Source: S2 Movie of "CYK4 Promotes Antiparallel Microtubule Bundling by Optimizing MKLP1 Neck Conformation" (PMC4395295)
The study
Centralspindlin consists of two copies of the kinesin-6 MKLP1 (ZEN-4 in C. elegans) and two of the non-motor subunit CYK4. The authors use high-speed atomic force microscopy (AFM), FRET and in vitro assays to study how the complex is built and works.

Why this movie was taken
It shows full-length C. elegans ZEN-4 tagged with the fluorescent protein mAG (Z775mAG), made in bacteria, without CYK-4. The protein lies on mica in buffer with slightly raised salt (25 mM KCl), chosen to limit stretching by adsorption to the surface; a companion movie uses no KCl. Left: height above the mica in orange, brighter being higher. Right: the same image in grey with the authors' domain assignment, made by comparing constructs: yellow, motor domains; cyan, part of the neck; magenta, coiled coil and tail; green, C-terminal domain plus mAG. Area 70 × 70 nm, 80 × 80 pixels, one frame per 100 ms, clock 0.10 to 20.00 s. Scale bar 20 nm.

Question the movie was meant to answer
What parts can be seen in a single ZEN-4 molecule under this condition, and how do they move?

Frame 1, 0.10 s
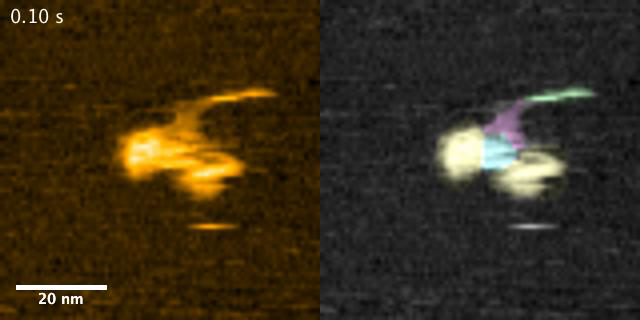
The protein is ZEN-4, the kinesin-6 motor subunit of centralspindlin, here a single molecule without its partner CYK-4. Two chains pair through a coiled coil, each with an N-terminal motor domain joined by a neck and a C-terminal region that here carries mAG. In cells, the motors bind and move along microtubules, and with CYK-4, which binds the neck region, the complex helps bundle antiparallel microtubules in the central spindle for cytokinesis. With no microtubule here, any motion should reflect thermal flexibility and contact with mica or tip, not stepping. The experiment asks how freely the motors and tail move when CYK-4 does not occupy the neck.

The dimer now lies with its motor domains apart, their centres about 15 nm from each other and bridged by the assigned neck. One motor is tall and compact; the other is broken into offset streaks, probably because it shifted while the tip scanned it line by line. The coiled coil leaves the neck as a lower, narrow stalk, as expected for a thin rod. The C-terminal domain plus mAG appears as a thin streak rather than a globule, so it was probably moving too fast to be imaged whole. One frame cannot establish either motion.

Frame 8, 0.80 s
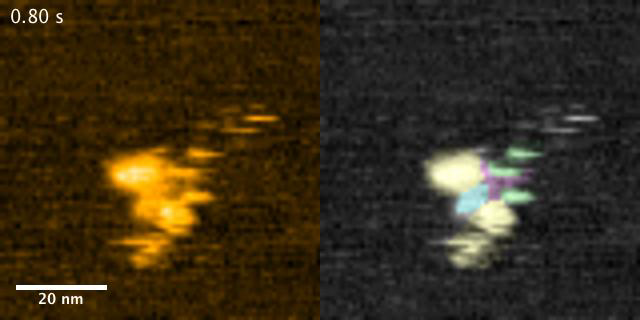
ZEN-4's two motor domains keep changing their spacing and orientation, as expected if flexible neck segments tether them and thermal motion drives them. Their centres stand about 12 nm apart at 0.20 s, spread to about 19 nm by 0.30 s, lie side by side at 0.50–0.60 s, then separate again around a curved, neck-bridged arc at 0.70 s. One motor wanders over only about 10 nm while its partner swings across roughly 20 nm, so the first probably sticks better to mica, although identical motors cannot be tracked with certainty. At 0.80 s three motor-like patches appear. A dimer has only two motors, so the patch farthest from the tail is probably one motor that jumped mid-scan and was imaged twice.

The C-terminal domains plus mAG move faster still, leaving scattered streaks in nearly every frame, which supports the earlier reading. The coiled coil shows as a broad, low stalk at 0.50 s but is short and fragmented now, probably because it swings or lifts off the mica. Tip pushing could add to all these motions.

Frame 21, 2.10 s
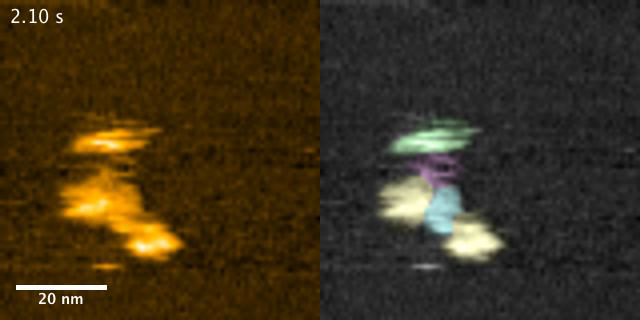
ZEN-4 holds the mica only loosely while its motors and tail explore different arrangements around the neck. The motor pair slides about 10 nm between 0.90 and 1.70 s, so its adhesion is probably weak. The motors close into one mass at 0.90 s, stand about 9–13 nm apart until 1.70 s, then spread to about 18 nm now. Only two motors are assigned from 1.00 s onward, supporting the view that the third patch at 0.80 s was one motor imaged twice. At 1.90 s the neck stands out as a small globule with a gap to one motor, so that link is probably too thin or mobile to image. Other work reports that part of the MKLP1 neck folds into a globular domain that keeps the two heads moderately spaced, near 13 nm (PMC7876049).

The C-terminal ends briefly become whole. At 1.30 s one C-terminal domain plus mAG is a rounded globule about 9 nm across, and at 1.40 s two globules stand about 15 nm apart, one beside a motor. Each chain carries one mAG, so these are most simply the two chain ends on separate flexible linkers. C-terminal signal reaches about 27 nm from the neck at 1.20 and 1.90 s but lies closer at 1.70 s and now. The coiled coil between remains faint and smeared, probably because it swings above the mica. This back-and-forth fits tethered thermal motion.

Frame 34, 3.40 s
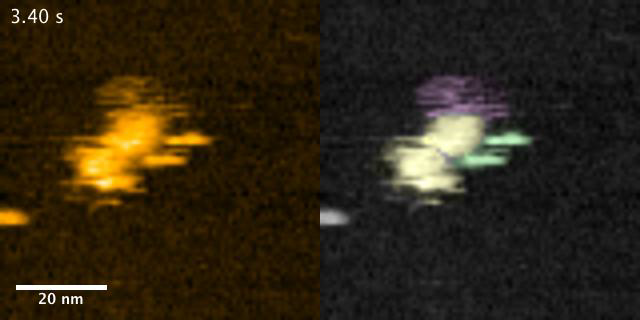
ZEN-4 keeps rearranging around its neck, and its motor pair slides farther along the mica. The pair shifts by nearly 20 nm between 2.10 and 3.20 s, then slightly back, again pointing to weak adhesion, although sample drift could contribute. The motor centres stay about 10–16 nm apart, closest at 2.70 s. Three motor-like lobes at 2.30 s, one more than a dimer owns, suggest that a motor again jumped mid-scan. The line joining the motors turns by almost a right angle between 2.70 and 3.00 s, with the neck between them, as expected for a flexible joint.

The tail swings more widely. At 2.50 s the coiled coil is a broken strip leading to a C-terminal domain plus mAG about 30 nm from the neck; at 2.70 s it almost vanishes, probably lifted or moving too fast. Now the C-terminal patches lie beside the motors while the coiled coil smears beyond one of them. The tail may bend back, or it may have swung mid-scan; one frame cannot decide.

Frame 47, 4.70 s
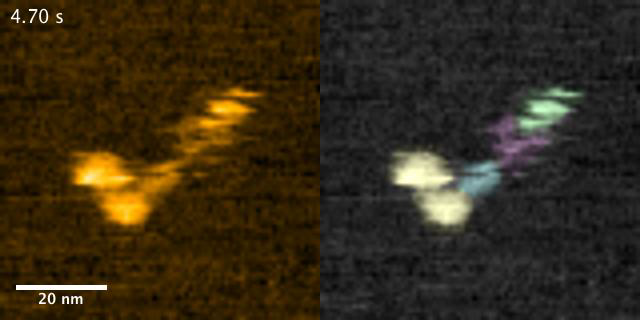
ZEN-4 unfolds within 0.2 s from a compact arrangement into its clearest end-to-end layout so far. At 4.50 s the motors lie side by side over the neck; now the neck emerges from between them as a low, Y-shaped junction, continuing through the coiled coil to the C-terminal domains plus mAG about 30 nm from the motors. This matches the chain order, and probably shows a thermally swinging tail briefly caught extended on the mica.

From 4.10 to 4.50 s, one C-terminal patch stays beside a motor while another lies beyond the coiled coil, 14–21 nm away. Their recurrence, with the near patch becoming globular at 4.50 s, favours two chain ends on separate flexible linkers over one end scanned twice. One end can probably reach back to the motors, as suspected at 3.40 s. Both signals now lie together at the tip.

The motors keep pivoting, 10–14 nm apart, so tail extension does not require them to spread.

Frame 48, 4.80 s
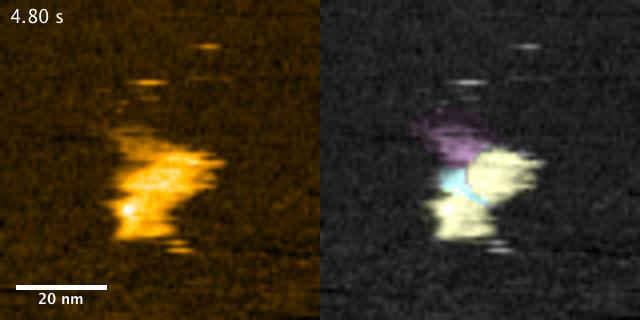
ZEN-4 loses its extended layout within one 0.1 s frame, so the end-to-end form at 4.70 s was short-lived. One motor stays within about 4 nm while a motor appears on the opposite side of the neck. The simplest reading is that its partner swung almost 20 nm around the flexible joint, though identical motors could have exchanged places. Their centres open only slightly, from about 10 to 13 nm.

The coiled coil swings by roughly 50° and is now a short, low smear beside the motors, probably because its far part is lifted or moving. No C-terminal domain plus mAG is assigned. Isolated streaks about 20–33 nm from the neck, one of them past the lower motor, may be these ends crossing the tip's path for only a few milliseconds, but stray material is possible.

The neck, low at 4.70 s, now stands nearly as high as the motors. A motor or folded-back end probably overlaps it, making domain boundaries here uncertain.

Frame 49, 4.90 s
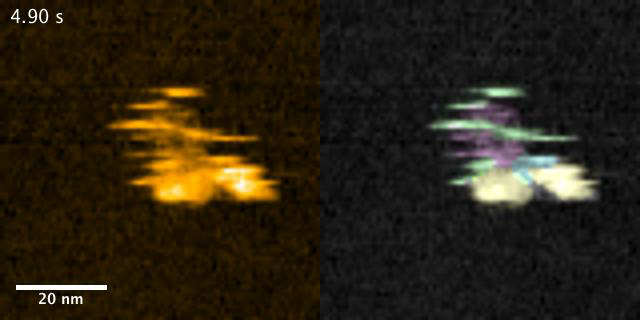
ZEN-4's tail comes back onto the mica within 0.1 s, but its two C-terminal ends stay too mobile to image whole. The coiled coil is again a low, patchy stalk about 15 nm long leaving the neck. At least five streaks assigned to the C-terminal domains plus mAG lie on both sides of it, from beside one motor to about 24 nm from the neck. Two ends cannot fill so many places at once, so each was probably caught repeatedly as it swung within a single scan. This supports reading the isolated streaks at 4.80 s as chain ends rather than stray material.

The motors separate into two compact heads, still about 13 nm apart, while the line joining them turns by roughly 45°. Either both shifted 10–14 nm, or one stayed nearly still while its partner swung over 20 nm. Between them the neck is low and thin again, which fits the earlier suspicion that another domain overlapped it at 4.80 s.

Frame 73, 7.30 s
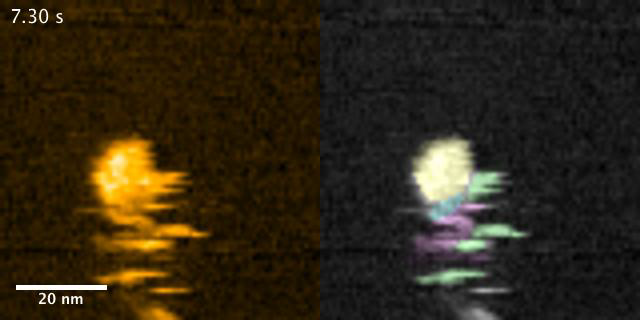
ZEN-4's tail flips to the opposite side of its motors within 0.1 s, and the motors then close into one mass. The motors first keep pivoting: they are about 11 nm apart at 5.30 s, merged at 5.60 and 6.40 s, and roughly 16–18 nm apart around the neck at 5.70 and 6.50 s. The tail keeps to one side through 7.00 s, and by 7.10 s the coiled coil lies on the other. Across that flip one motor stays within about 1 nm while its partner shifts about 10 nm, so a flexible neck probably let the tail swing without the whole molecule detaching. The motors merge by 7.20 s, and the mass slides about 10 nm by 7.30 s, as expected for weak adhesion. It is now about 13 × 15 nm, little larger than one motor appeared at 5.70 s. The motors probably touch or partly overlap, although one could be lifted.

At 5.80 s one C-terminal domain plus mAG rests as a globule about 26 nm from the neck. C-terminal signals now lie both beside the motors, as at 5.30 and 6.10 s, and about 15 nm beyond the neck, consistent with two separately tethered ends. The unassigned material farther out may be another molecule.

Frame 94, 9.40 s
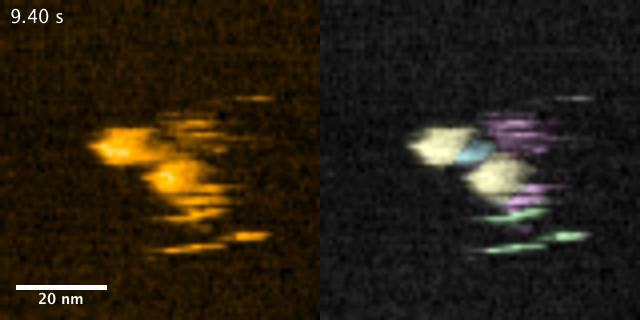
ZEN-4's tail pivots around motors that hold their place, and then one C-terminal end settles near a single spot on the mica. From 7.40 to 7.60 s the motors form one compact mass and no domain is assigned; by 7.80 s the tail lies back on the side it left at 7.10 s. One motor stays within about 1 nm between 8.00 and 8.30 s, yet the tail turns by more than a right angle between 8.20 and 8.30 s, and it swings back by about as much by 8.70 s. Bending at the neck can therefore reorient the tail without the motors letting go.

One C-terminal domain plus mAG rests as a compact patch about 30 nm from the neck at 8.20 s, 26 nm at 8.30 s and 23 nm at 8.70 s, in a different place each time. From 8.80 to 9.30 s C-terminal signal recurs within about 5 nm of one place in most frames, as a rounded globule at 9.00 and 9.30 s. That end probably held, or kept returning to, the same site. At 9.10 s a second patch lies about 21 nm from it, supporting separate flexible linkers. The coiled coil between remains a faint smear.

The motors stay close, mostly 8–12 nm apart or merged, then open to about 15 nm around the neck at 9.40 s. Their close contact is therefore reversible, not a stable closed state. Coiled-coil fragments on both sides of one motor now suggest the tail swung mid-scan.

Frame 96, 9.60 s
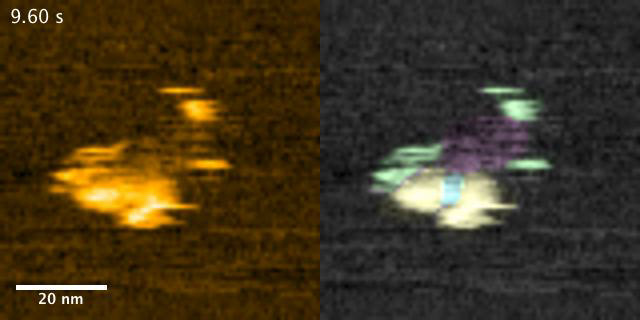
ZEN-4 brings its tail back to one side of its motors within 0.1 s, and one C-terminal end again rests where it did before while the ends then separate. At 9.50 s the coiled coil is a patchy stalk running from the neck to one large C-terminal patch about 21 nm away, within about 2 nm of the globule seen at 9.00 and 9.30 s. No other C-terminal signal is assigned, so both ends, each carrying mAG, may lie together there. By 9.60 s a smaller globule remains within about 1 nm of that place, while streaks appear beside one motor, up to about 28 nm from it. This again favours two ends on separate flexible linkers. Three sites exceed two ends, so a mobile end was probably scanned more than once.

The motors stay about 14 nm apart but shift roughly 4–8 nm while the globule stays put. A C-terminal domain can therefore cling to one site on the mica as the motors slide, so the motors are not always the fixed point. A fixed globule also makes whole-sample drift an unlikely cause of the motor shift. The offset edge of one motor suggests it moved mid-scan.

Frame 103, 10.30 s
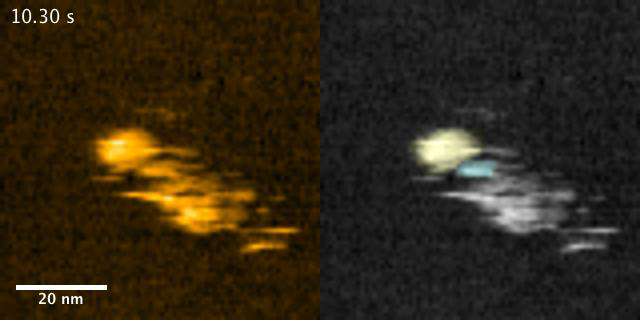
ZEN-4's two C-terminal ends stand clearly apart at 9.90 s, before the molecule loses its readable layout. One C-terminal domain plus mAG forms a globule about 23 nm from the neck, joined by the coiled coil and still within about 3 nm of its 9.50 s position, so that end has probably clung to one site. The other is a patch about 17 nm out on a different bearing, roughly 13 nm from the first. Two substantial patches in one scan strengthen the case for separately tethered ends. By 10.10 s the tail is a zigzag of streaks, probably swinging during the scan, and at 10.20 s it is short and close to the motors.

The motors stay about 13–16 nm apart through 10.20 s except at 10.00 s, when they spread to roughly 20 nm on either side of the neck; one shifts little until 9.90 s. By 10.30 s only one motor and the neck are assigned. A smeared mass now lies about 22 nm from that motor, with streaks beyond, and the former tail side is nearly empty. Most likely the tail swung around and overlaps the mobile second motor, which would explain the missing assignments; a passing second molecule is less likely but possible.

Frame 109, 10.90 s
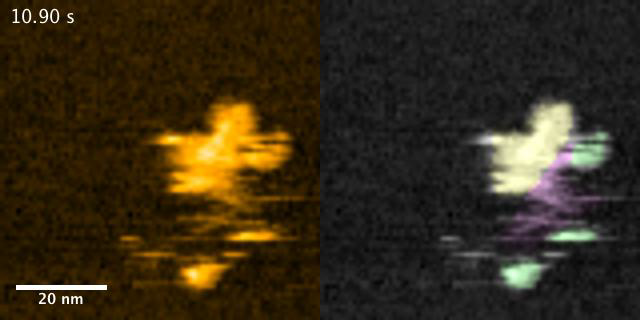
ZEN-4 regains a readable dimer layout within 0.1 s, then its tail swings from one side of the motors to the other. At 10.40 s a second motor stands about 14 nm from the first, roughly 7 nm from the smeared mass at 10.30 s. That supports the suspected hidden motor and makes a passing molecule less likely.

At 10.50 s the C-terminal domains plus mAG form two patches about 17 nm apart, flanking the coiled coil, as expected for separately tethered ends. After a compact, unassigned mass at 10.60 s, the tail lies on the other side at 10.70 s. Coiled-coil and C-terminal signals flank the motors on both sides at 10.80 s; since one paired rod cannot point both ways, it probably swung mid-scan.

The motors merge again at 10.80 s and now form an irregular mass about 15 nm from the pair's 10.40 s position, consistent with weak adhesion, though drift may contribute. One C-terminal patch touches it, another lies about 27 nm away.

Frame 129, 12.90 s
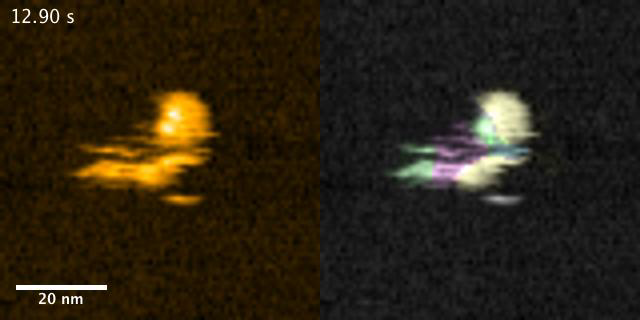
ZEN-4 reopens from its merged state, swings its tail back across the motors and then rearranges repeatedly, with close motor contact again reversible. By 11.20 s the neck bridges motors 13 nm apart and the tail has reversed to their opposite side. The motors spread to about 19 nm at 11.40 s around a forked neck, draw in to roughly 9 nm at 11.80 s, and stand 16 nm apart at 12.20 s as compact heads joined by a low, narrow neck. The C-terminal domains plus mAG show as a globule against one motor at 11.50 s and another on the far side of the motors at 11.80 s. None is assigned at 12.20 s, so both ends were probably lifted or too mobile to image.

The molecule becomes unreadable at 12.40 and 12.80 s, probably because it moved during the scan, and recovers a dimer layout 0.1 s later each time. The motor pair wanders over about 15 nm up to 12.30 s, then shifts by about 18 nm between 12.60 and 12.90 s as the tail turns by roughly 50°. This fits weak motor adhesion giving way, though drift or tip pushing could contribute. Now one C-terminal end lies against a motor while another reaches about 21 nm from the neck, as expected for separate flexible linkers.

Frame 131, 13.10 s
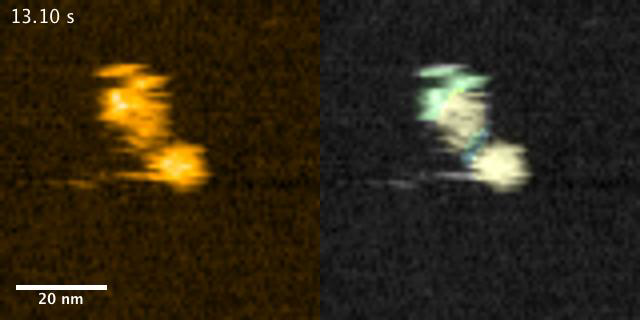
ZEN-4 throws its tail out and then swings it round to its motors' other side within 0.2 s, so contact between tail ends and motors here is brief. At 13.00 s the C-terminal end that lay against a motor at 12.90 s has left; two patches of C-terminal domain plus mAG lie about 24–26 nm from the neck, beyond a smeared coiled coil. By 13.10 s C-terminal signal instead caps one motor, after a swing of roughly 100° or more. Some kinesins, such as kinesin-1, fold their tails onto their motors to inhibit themselves; such short contacts look more like chance encounters than a stable fold of that kind.

The uncapped motor stays within about 1–2 nm during the swing and probably serves as the pivot, while its partner, split mid-scan at 13.00 s, shifts about 8 nm. They remain 13–14 nm apart around the neck. No coiled coil is assigned now: it is probably lifted or hidden by the capped motor. Faint streaks on the former tail side may be the tail, caught mid-swing.

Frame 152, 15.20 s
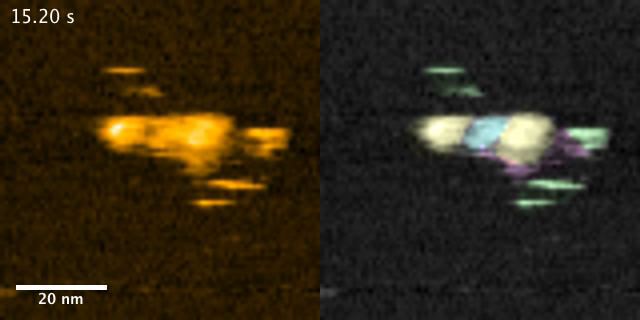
ZEN-4's tail keeps sweeping around the neck while one motor holds comparatively still, staying within about 5 nm of its mean position until 14.30 s and so probably the better-adhered pivot. C-terminal signal caps the other motor again at 13.40 s but has left by 13.50 s. The tail swings by roughly a quarter turn, and at 13.90 s it lies end to end behind the motors, with two C-terminal domains plus mAG as separate globules about 21 and 31 nm from the neck. This is the clearest view so far of two chain ends, and by 14.00 s it is lost.

At 14.40 s the motors spread to about 24 nm, their widest so far, with the neck as a separate body between them. If part of the neck stays folded as a globule, the links on either side are probably stretched out.

By 14.70–14.90 s the tail draws in: the coiled coil and C-terminal signal form a lobe between the motors, at last only about 12 nm from the neck. A stiff rod should not shorten, so it probably bends, tilts off the mica or overlaps the neck. This compact form has opened by 15.20 s, so it is not a lasting fold.

The motors, about 19 nm apart, now flank a broad neck almost in line. C-terminal streaks on both sides of them, plus a patch about 23 nm out, suggest ends caught repeatedly mid-swing.

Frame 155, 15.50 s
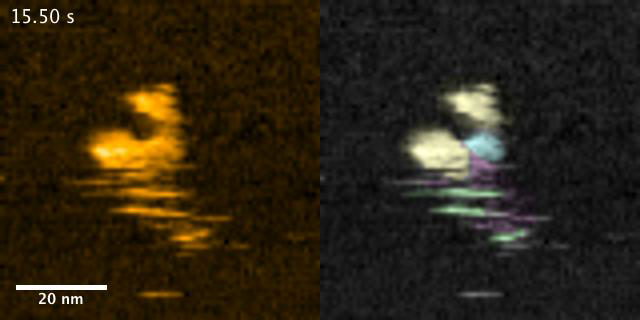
ZEN-4 folds its motor pair from an almost straight line into a V, while its tail stays on one side. One motor holds within about 4 nm and probably remains the pivot; its partner swings roughly 10 nm between 15.30 and 15.40 s. The motors close from about 18 to 11 nm at 15.30 s, hiding most of the neck. By 15.50 s they stand 13 nm apart, with the neck at the vertex and a bare gap between the heads. Each neck link therefore seems to act as its own hinge, so a motor can swing without carrying the tail along.

At 15.30 s one C-terminal domain plus mAG rests as a globule about 30 nm from the neck, while a streak 18 nm from it fits the other, mobile end. The globule is gone 0.1 s later, so its hold on mica was brief. The ends now appear as streaks 12–20 nm out, crossing a smeared coiled coil that is probably swinging.

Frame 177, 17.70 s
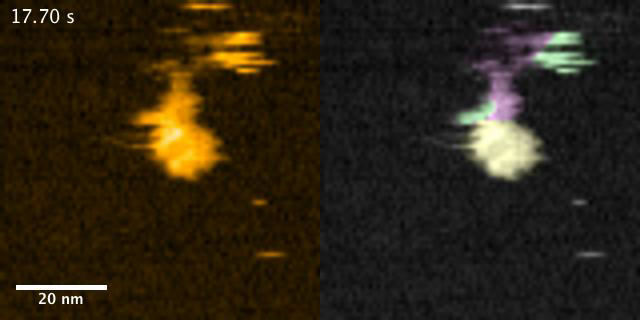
ZEN-4 throws its tail to the opposite side of its motors, then draws the motors from an open pair into close contact. By 15.90 s the coiled coil points the other way, with one C-terminal domain plus mAG resting as a globule about 18 nm from the neck. Three motor patches appear, so one motor probably jumped mid-scan, as at 0.80 s. The tail then stays on this side through 17.70 s. The motors move about 10–18 nm apart, and at 16.90 s they make a clear Y: two compact heads about 18 nm apart, the neck between them, and a stalk leading to a C-terminal patch about 20 nm out.

At 17.00 s the molecule forms an unassigned mass about 20 nm across, probably because the neck or a chain end overlaps the motors. The heads part again to about 14 nm at 17.10 s, touch as two lobes at 17.30 s, and have merged by 17.70 s, so even this closing is stop-and-go. No neck is assigned now; it may be hidden under the motors or contribute to the thick stalk base. One C-terminal end lies against this base, another about 23 nm away, again fitting separate linkers. The stalk's sharp turn could be a bend or a mid-scan swing.

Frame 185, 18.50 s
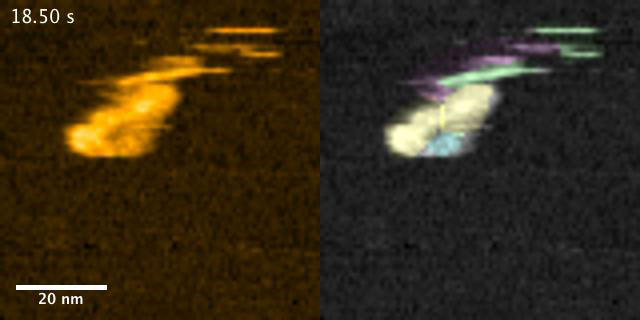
ZEN-4 repeatedly opens and closes its motors, ending a compact state with a spread to about 20 nm within 0.1 s, then partly folds again with the tail on one side throughout. The two heads separate by 17.80 s, about 9 nm apart, so the contact at 17.70 s was reversible too. They form a V at 18.00 s, with the neck at its vertex, yet look like one round mass at 18.30 s. By 18.40 s they stand about 20 nm apart in a nearly straight line on either side of a broad neck, a spread exceeded so far only at 14.40 s and about matched at 10.00 s. Kinesin-6 motors have unusually long necks (PMC7876049), which could allow this reach when CYK-4 is absent. The line joining the motors turns by nearly a right angle between some frames, again pointing to independent hinges.

C-terminal domain plus mAG lies against a motor at 17.80 and 18.20 s, while another patch lies beyond the coiled coil at 18.20 s, consistent with two tethered ends. At 18.30 s a patch assigned as C-terminal lies on the motors' far side, opposite the tail; it could instead be the second motor.

By 18.50 s the motors are about 13 nm apart. The molecule's abrupt straight edge suggests it jumped or detached mid-scan, so the neck's position opposite the tail may not be real.

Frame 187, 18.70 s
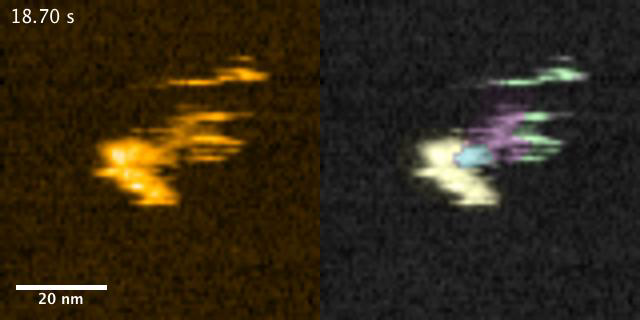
ZEN-4 swings one motor to the other side of the neck within 0.1 s, then draws the pair together while its tail stays on the same side. By 18.60 s one motor has shifted only about 5 nm, whereas the other appears about 17 nm from its partner's earlier place. This again fits independent neck hinges, though identical motors could have exchanged places. The neck lies between motors about 16 nm apart, with a bare gap to the lower one, so that link is probably too thin or mobile to image. By 18.70 s the motors touch, about 10 nm apart, and the neck lies on their tail side. The molecule's quick return favours a mid-scan jump or brief lift at 18.50 s over lasting loss; the lobe then assigned as neck may have been the swinging motor caught again.

C-terminal streaks fan around a smeared coiled coil at 18.60 s, too many for two ends caught once each. Now they lie about 15 and 27 nm from the neck, consistent with separately tethered, mobile ends.

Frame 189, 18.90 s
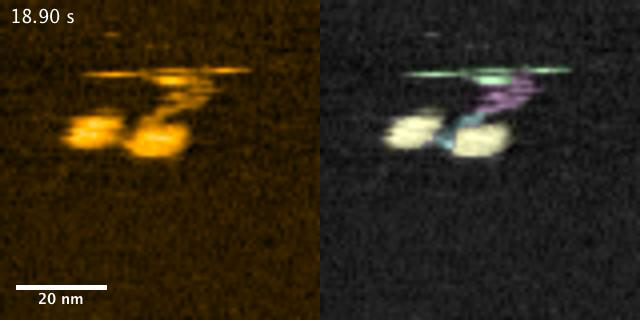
ZEN-4 opens its touching motors, then swings one of them round the neck, while the tail only tilts and stays on the same side. By 18.80 s the heads stand about 17 nm apart at either end of a broad, low neck, so the contact at 18.70 s was again reversible. By 18.90 s their joining line has turned by about 65°. The simplest reading is that one motor shifted about 4 nm and its partner about 13 nm, consistent with independent neck hinges. Both heads are now compact, so they probably rested during the scan. The neck has become a thin curve between them, leading into a zigzag coiled coil that was probably swinging.

The C-terminal domains plus mAG stay much more mobile. Two streaks about 27 nm apart now lie on nearly neighbouring scan lines, recorded only a millisecond or so apart. This fits two separately tethered ends, though one fast end could have crossed that distance.

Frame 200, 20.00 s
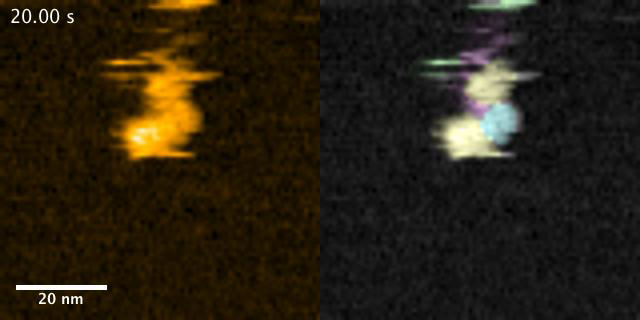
ZEN-4 stretches its motor pair, closes it, and partly reopens it, while the tail stays on the same side. The motors stand about 16–17 nm apart around the neck at 19.10–19.30 s, merge by 19.50 s into a mass about 16 nm long, stay about 8–10 nm apart through 19.70 s, then part to about 12 nm. In the compact form the motors probably touch, overlap or ride partly over the neck. They are now about 13 nm apart, again arguing against a stable closed state.

The neck shows as a separate small globule at 19.20–19.30 s, is hidden from 19.50 to 19.70 s, and is now a globule about half a motor's area. This fits the reported folding of part of the MKLP1 neck into a globular domain that keeps the heads near 13 nm apart (PMC7876049), with thin links on either side, although a motor caught twice could be mislabelled.

C-terminal domains plus mAG lie on two bearings at 19.80 s and now about 17 and at least 26 nm from the neck, the farther cut by the scan edge, fitting separate linkers. Across these 20 s, ZEN-4 without CYK-4 remains loosely hinged, settling into no lasting shape.

